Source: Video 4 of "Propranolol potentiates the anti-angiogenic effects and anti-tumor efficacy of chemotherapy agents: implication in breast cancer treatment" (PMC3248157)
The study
The authors test the beta-blocker propranolol, alone and with the chemotherapy drugs 5-fluorouracil or paclitaxel, on cultured cancer and endothelial cells and in mice carrying human breast tumours.

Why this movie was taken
It is a time-lapse version of the Matrigel assay, which assesses how far endothelial cells form capillary-like structures. Human microvascular endothelial cells (HMEC-1) were seeded on Matrigel, here probably with 10 µM propranolol plus 10 nM paclitaxel. Single greyscale panel without any colour marker; 5X objective, 37°C and 5% CO2. One picture every 5 min for 9 h from the beginning of drug treatment; the clock in the frames reads h:min:s. No scale bar.

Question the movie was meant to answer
How do the shape and arrangement of the endothelial cells on Matrigel behave over 9 h under this treatment?

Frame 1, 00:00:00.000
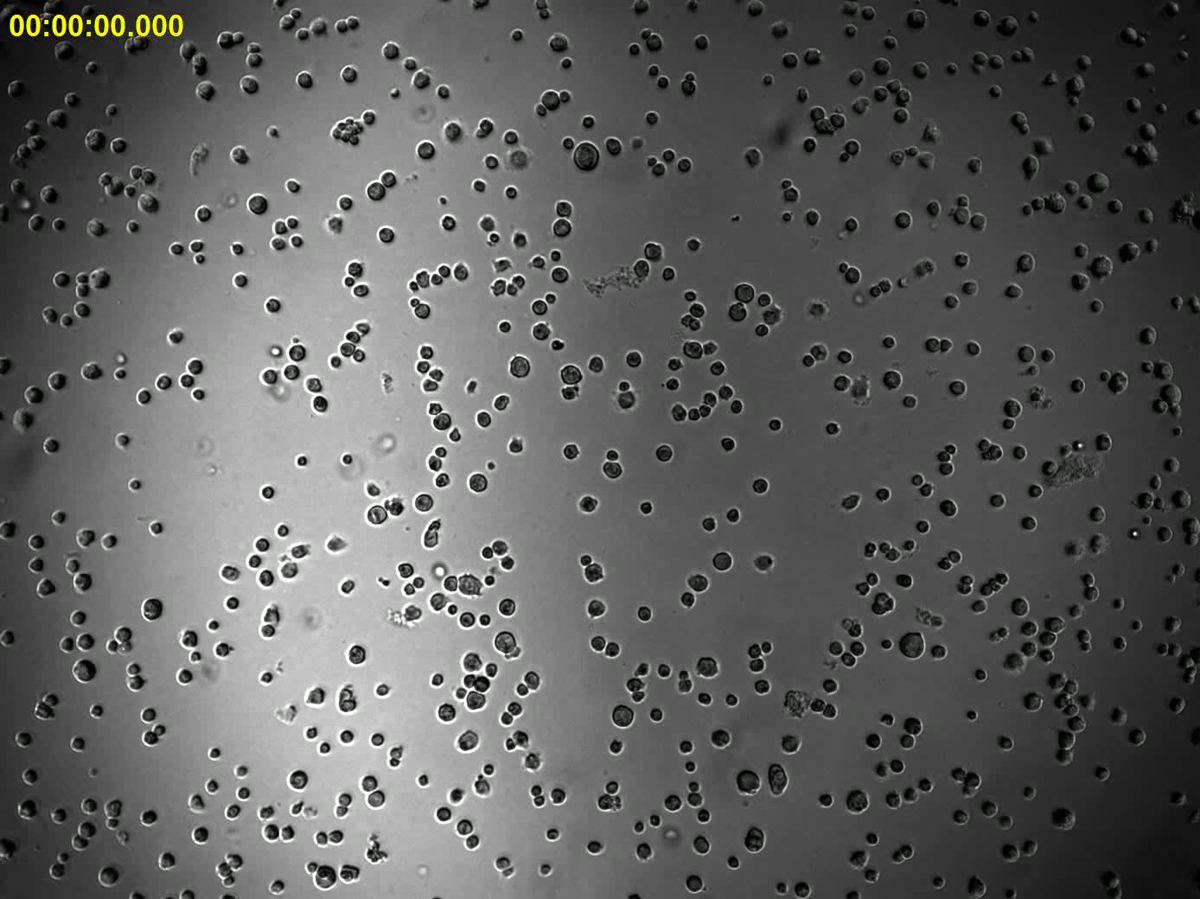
HMEC-1 cells are immortalised human microvascular endothelial cells, and Matrigel is a soft gel of basement-membrane proteins, mainly laminin and collagen IV. In other Matrigel work, endothelial cells attach, extend, pull matrix together with actomyosin force (PMC6327038) and join within hours into cords that enclose open meshes. Extension and steering probably also need dynamic microtubules. Paclitaxel binds microtubules, but its effect near 10 nM is uncertain: in HUVEC it halved microtubule dynamics and tube formation at about 0.5 nM, and the 8 nM dose halved division (PMC4506362), whereas other work in HUVEC and HMEC-1 reported raised dynamics (PMC3682088). Propranolol blocks beta-adrenergic receptors, which signal through cAMP. If the treatment is the inferred combination, the movie asks whether cells under both drugs can still elongate, find each other and hold a network.

At time zero the cells are freshly seeded and not yet organised. Nearly all are round and phase-bright at the rim, as expected of suspended cells with a contracted cortex and little adhesion, and no clear long protrusions are visible. They lie singly, in pairs or in short chance rows and small clumps, so contacts probably reflect how they settled. A few already have a fringed margin, probably the first adhesion. Diameters vary widely; the largest may be polyploid or swollen cells, and a few granular patches without a clear cell outline look like debris present before the drugs could have acted.

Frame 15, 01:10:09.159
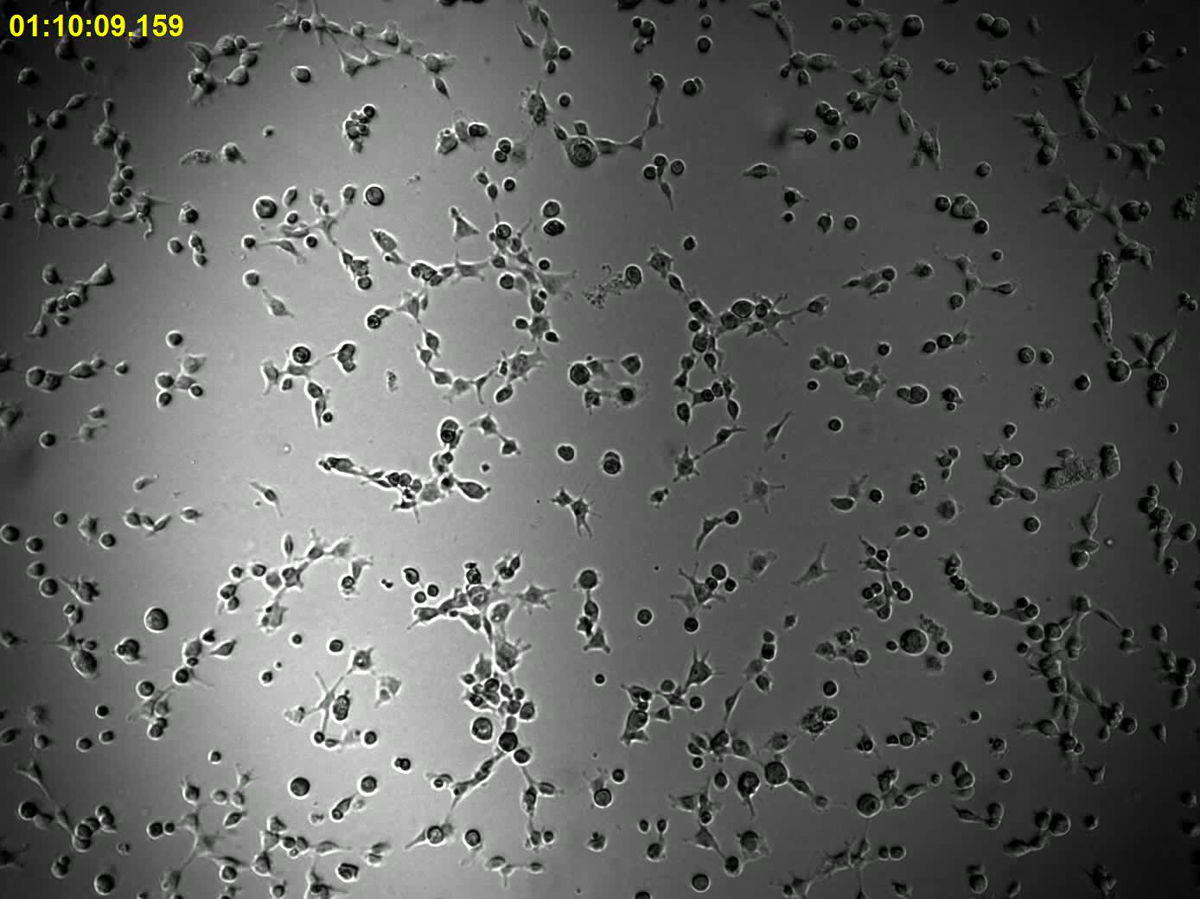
The HMEC-1 cells have attached, spread and begun joining into short cords. Many are already ragged at 10 min and put out spikes by about 25 min. By 35-45 min star-shaped and spindle cells reach roughly one or two cell diameters to touch neighbours, and the contacts then draw into chains. This early phase is probably driven mainly by integrin adhesion, actin-based protrusion and actomyosin pulling on the gel, and the drugs may still be accumulating.

The chains form where cells had settled close together: near the centre, chance rows have become an arc around an open, mesh-like space, while sparse cells stay isolated. Many cells, including most of the largest, remain round, perhaps weakly adherent or damaged.

The presumed untreated movie of the same study starts from a similar cell density but is further on by this time: cell-covered area has risen by about a fifth there and a tenth here, and separate cell groups have fallen to about two fifths of their starting number there and three fifths here. Spreading and linking are therefore probably slowed already, although this compares single fields.

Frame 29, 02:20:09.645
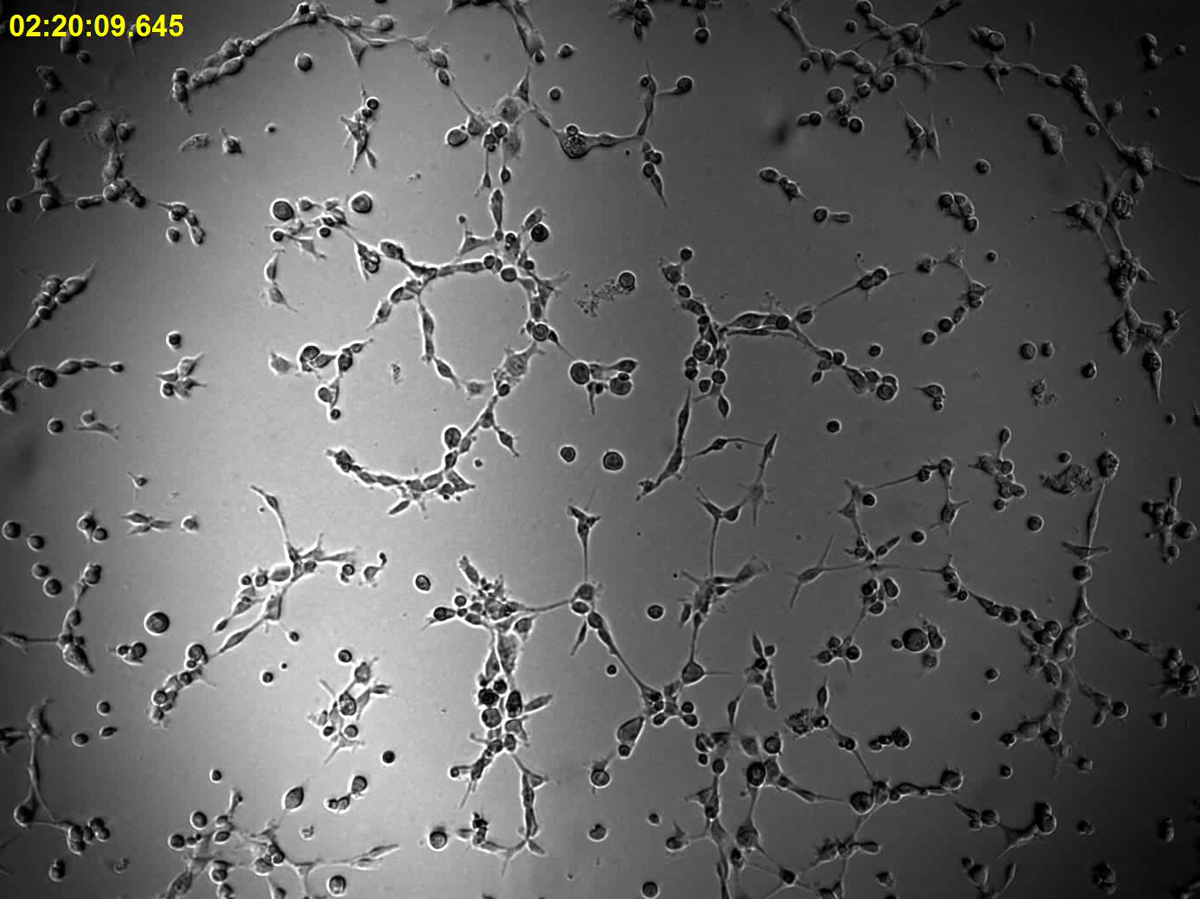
The HMEC-1 cells are now linking their short chains into longer branched cords, the start of a network. Elongated cells do the bridging: a spindle cell left of centre reaches the nearest chain by about 1:20-1:35 and stays tethered by a thin, taut process, while that chain joins the group below it. Linking continues to the end of this period: by about 2:05 the lower cluster is joined to the group on its right through a long thin process, and a cord forms to the right of them. Existing cords meanwhile straighten and thicken, probably through actomyosin tension along cell contacts and strained matrix.

The same pull can erase meshes as well as make them. The small loop near the upper edge has collapsed into a thick cord and the arc at the left margin has broken up, while the central mesh persists and its side now joins the chain below.

Elongation and contact-finding are not blocked at 2:20, but they lag: the largest connected group holds about a fifth of the cell-covered area, against more than two thirds in the presumed untreated movie. Isolated round cells remain, but one very large cell in an upper chain has flattened, so large size does not by itself mean damage, as I had suggested.

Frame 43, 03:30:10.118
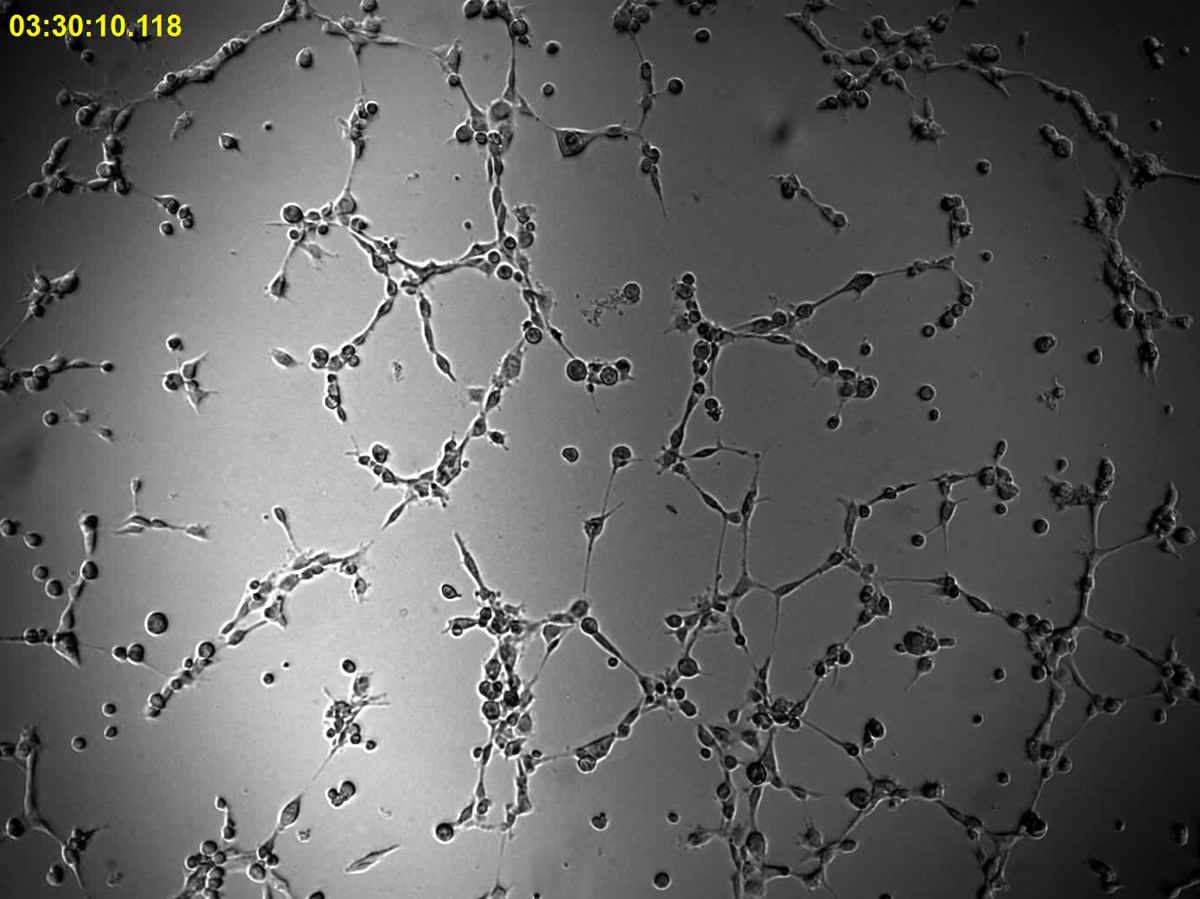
The HMEC-1 cells are now joining separate cords into a network of larger closed meshes. Several gaps close at about 2:45-3:05. The branched cord right of centre connects through slender spindle cells to the network below, and a thin process shuts the base of the triangular mesh in the lower centre. The new cords straighten and meet in three-way nodes, suggesting balanced tension.

Cells also find partners across bare gel. A spindle cell below the central arc and the tip of the chain to its lower left extend toward each other until they nearly touch at 3:30, probably guided by strained matrix, though secreted cues are possible. Another cell leaves its node near 2:45 and bridges the triangular mesh.

One large round cell is tethered by a neighbour without spreading. The central mesh is being remodelled: its inner strand draws back slightly from the flat cell that tied it to the far side, leaving a small gap, while the larger outer loop nearly closes. Elongation and migration clearly continue at 3:30.

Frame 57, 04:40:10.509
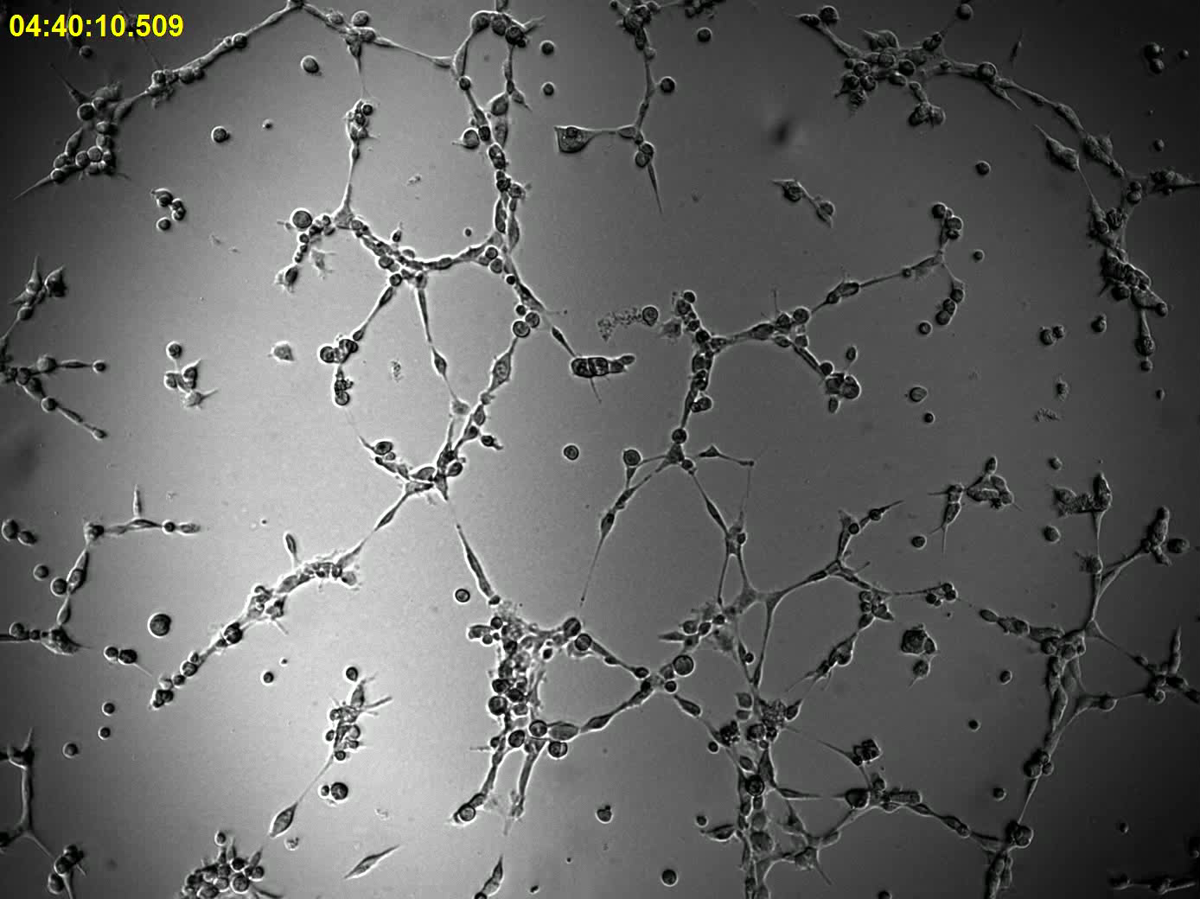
The HMEC-1 network now gains and loses links at the same time, so it is being rearranged as much as extended. The spindle cell above the lower cluster reaches the central arc by about 4:05 through a thin process, then stays stretched as a bridge, while the spindle cell below the arc completes its contact with the chain to the lower left. The inner strand and the flat cell opposite it close their small gap by about 4:05-4:20, so that strand again ties the two sides of the loop. The tethered round cell joins the right-hand cord by about 3:50 and its spindle neighbour follows by 4:40, nearly enclosing a large mesh; the round cell still has not spread.

Meanwhile, the flattened large cell in the upper chain loses its link to the central cord by about 3:55. A cord farther right splits, and some end groups tighten into clumps. Tension probably outcompetes weak contacts where few cells share the load. Whether the drugs weaken them cannot be judged here; bridging clearly persists at 4:40.

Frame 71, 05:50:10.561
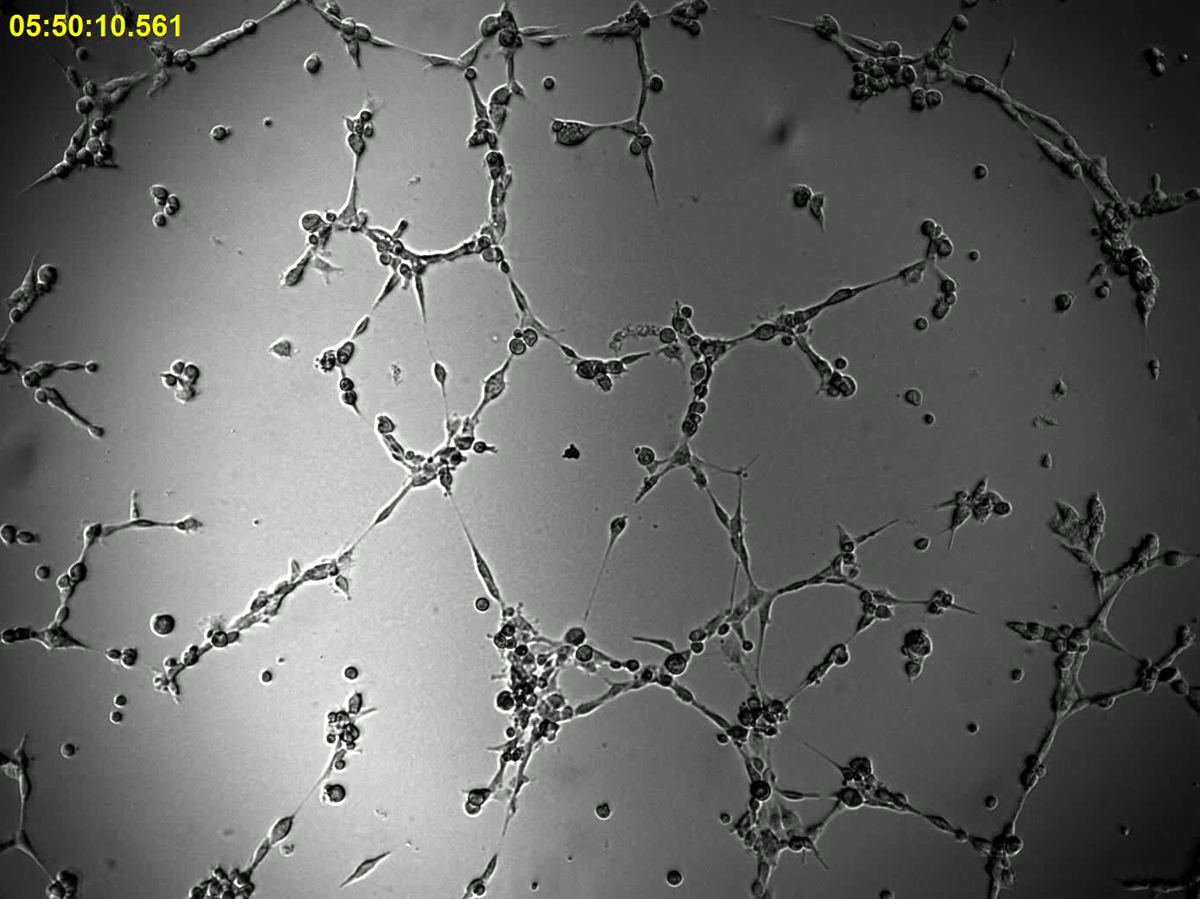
The HMEC-1 network is now shortening and compacting more than spreading, and even a cord several cells thick comes apart for a time: the right-hand cord parts from the node below it at about 5:15-5:30, and the node cell sends a process back up and regains it by about 5:35-5:45. The spindle cell that had bridged from the lower cluster to that cord lets go at its upper end by about 5:35 but keeps its lower tether, so the large central mesh reopens. In the lower centre, cells crowd into tighter clumps and the triangular mesh narrows, while doubled strands below the right-hand node draw together and detached groups become more compact. This fits actomyosin pull on cells and contacts with too little protrusion or adhesion to balance it, which could be normal network ageing or a drug effect.

Reaching has not stopped: the clump beside the central loop extends to within a short gap of the right-hand cord, and a spindle cell near the lower edge now bridges two clumps. One isolated round cell turns dark, shrunken and ragged from about 4:50, which probably marks injury or death, although a failed attempt to spread is possible.

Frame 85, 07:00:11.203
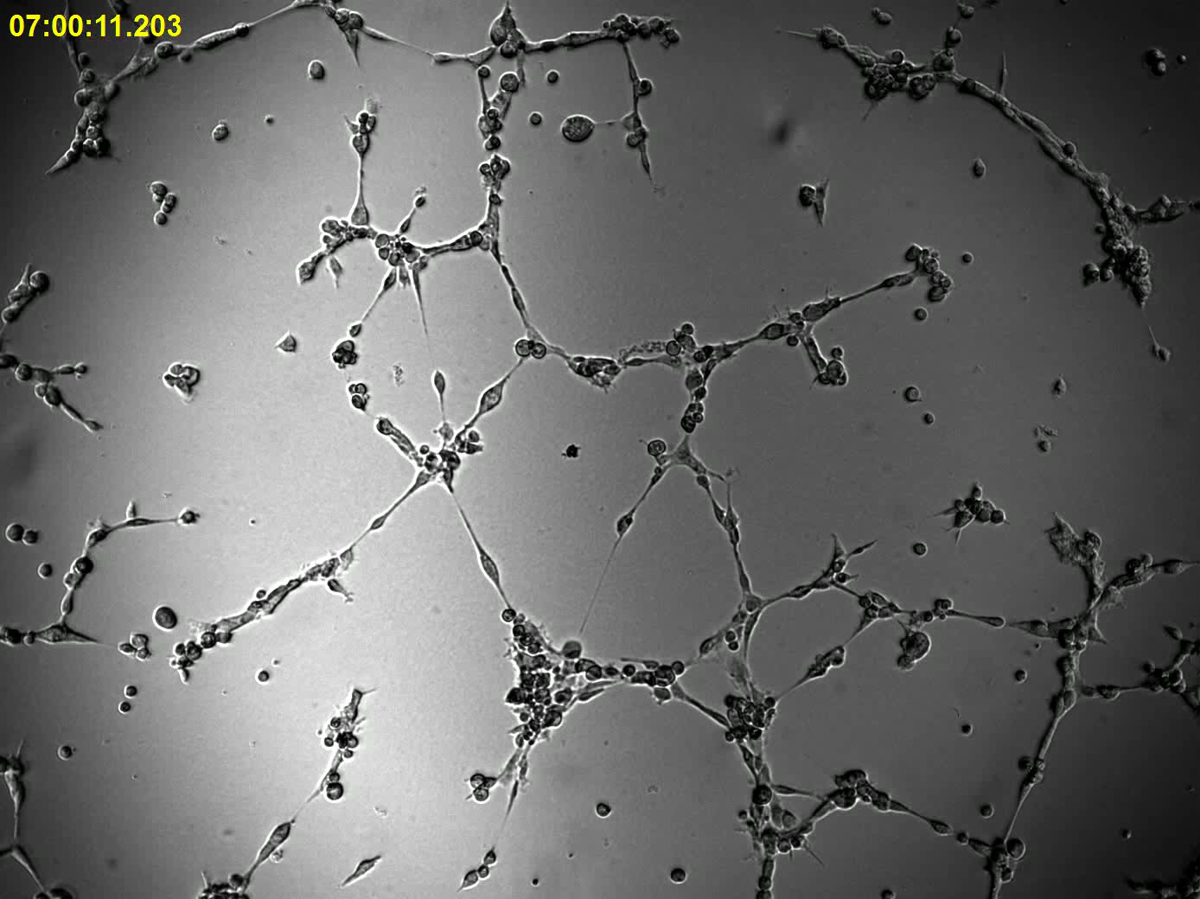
The HMEC-1 network now reconnects its main cords while continuing to compact, so the imbalance I described at 5:50 was not one-way. The clump beside the central loop bridges its short gap by about 6:00 and the spindle cell that had let go of the right-hand cord regains it by about 6:10, closing the large central mesh. An elongated cell also joins the lower-right branch to the network near the right margin by 6:05, but this contact opens again at about 6:35 and is only being re-approached at 7:00. Protrusion and contact formation still work, but new contacts are not always held.

In the lower centre, cells gather into a denser mass and the small mesh beside it collapses into a thick bundle, probably through actomyosin tension. Nearby round cells join two clumps, by migrating or being pulled in. Elsewhere the pull opens gaps: the left central loop fragments, its inner strand stretches its bridge to a barely visible thread, and the vertical branch above the upper left cluster loses its thin link to the upper cord by about 6:45.

The large flattened cell in the upper chain draws in its corners from about 6:35 and is a smooth oval on a thin tether by 7:00, its outline about a fifth smaller. Lost adhesion, injury or mitotic entry could each explain this; none identifies a drug effect.

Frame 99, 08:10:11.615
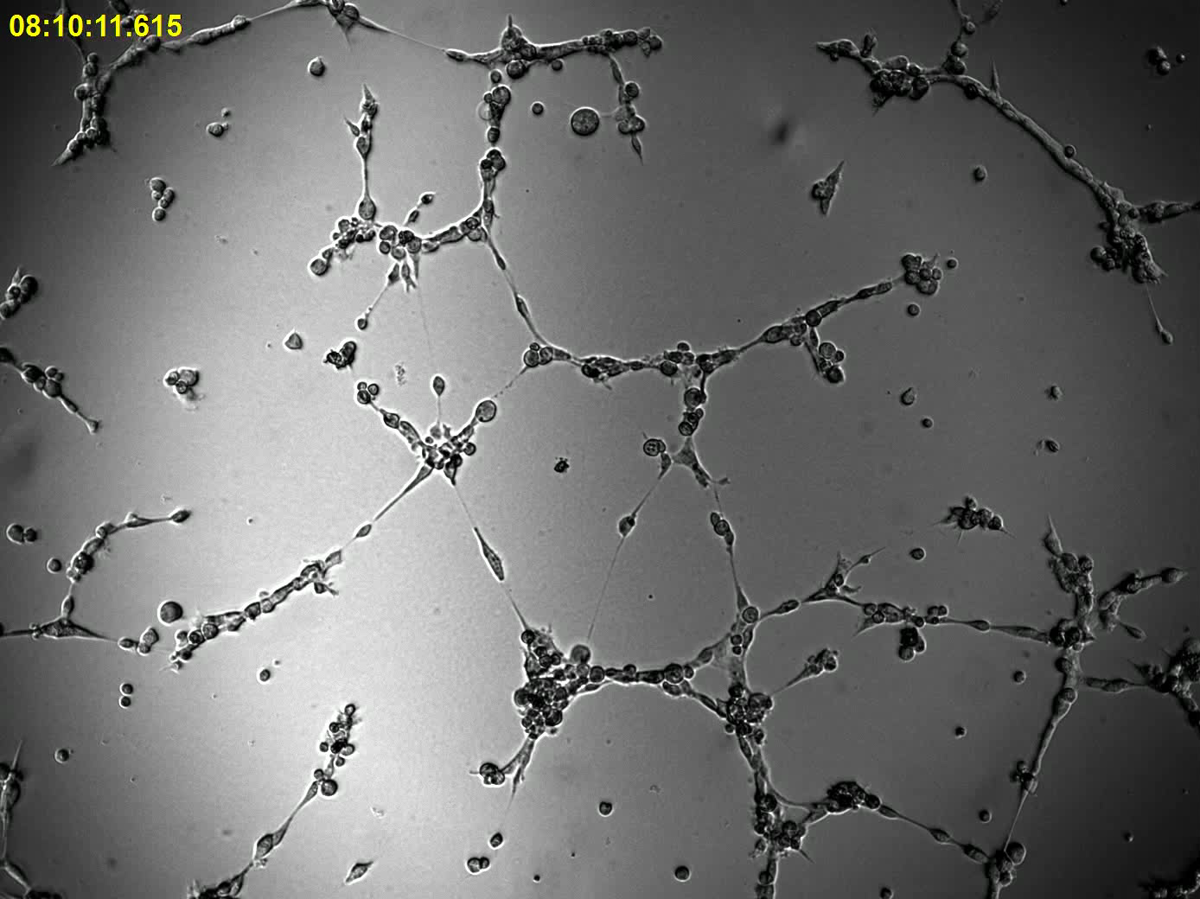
The HMEC-1 network now loses more support than it gains: its main cords largely persist, but the single cells bridging them thin out or retract. The spindle cell above the central node pulls in gradually from about 7:25 and is nearly round by 8:00, leaving only a fine, beaded thread to the upper cord. The bridge to the lower cluster thins at its lower end by about 8:00, and the right-hand cord also hangs on slender processes. In the lower right, a branch lets go of the chain above and compacts, reopening a small mesh, although a clump that had lain isolated below that chain is drawn up into it.

Probably actomyosin tension, carried by too few cells, exceeds adhesion and protrusion there, while most multicellular cords and clumps hold and tighten. Altered microtubule dynamics could weaken long processes, but ordinary network ageing would look similar.

The large cell completes its rounding by about 7:35 and does not divide. A thin tether still joins it to its chain at 8:10, so it has lost its spread shape without fully letting go; weak adhesion or injury fits, but mitotic arrest cannot be excluded.

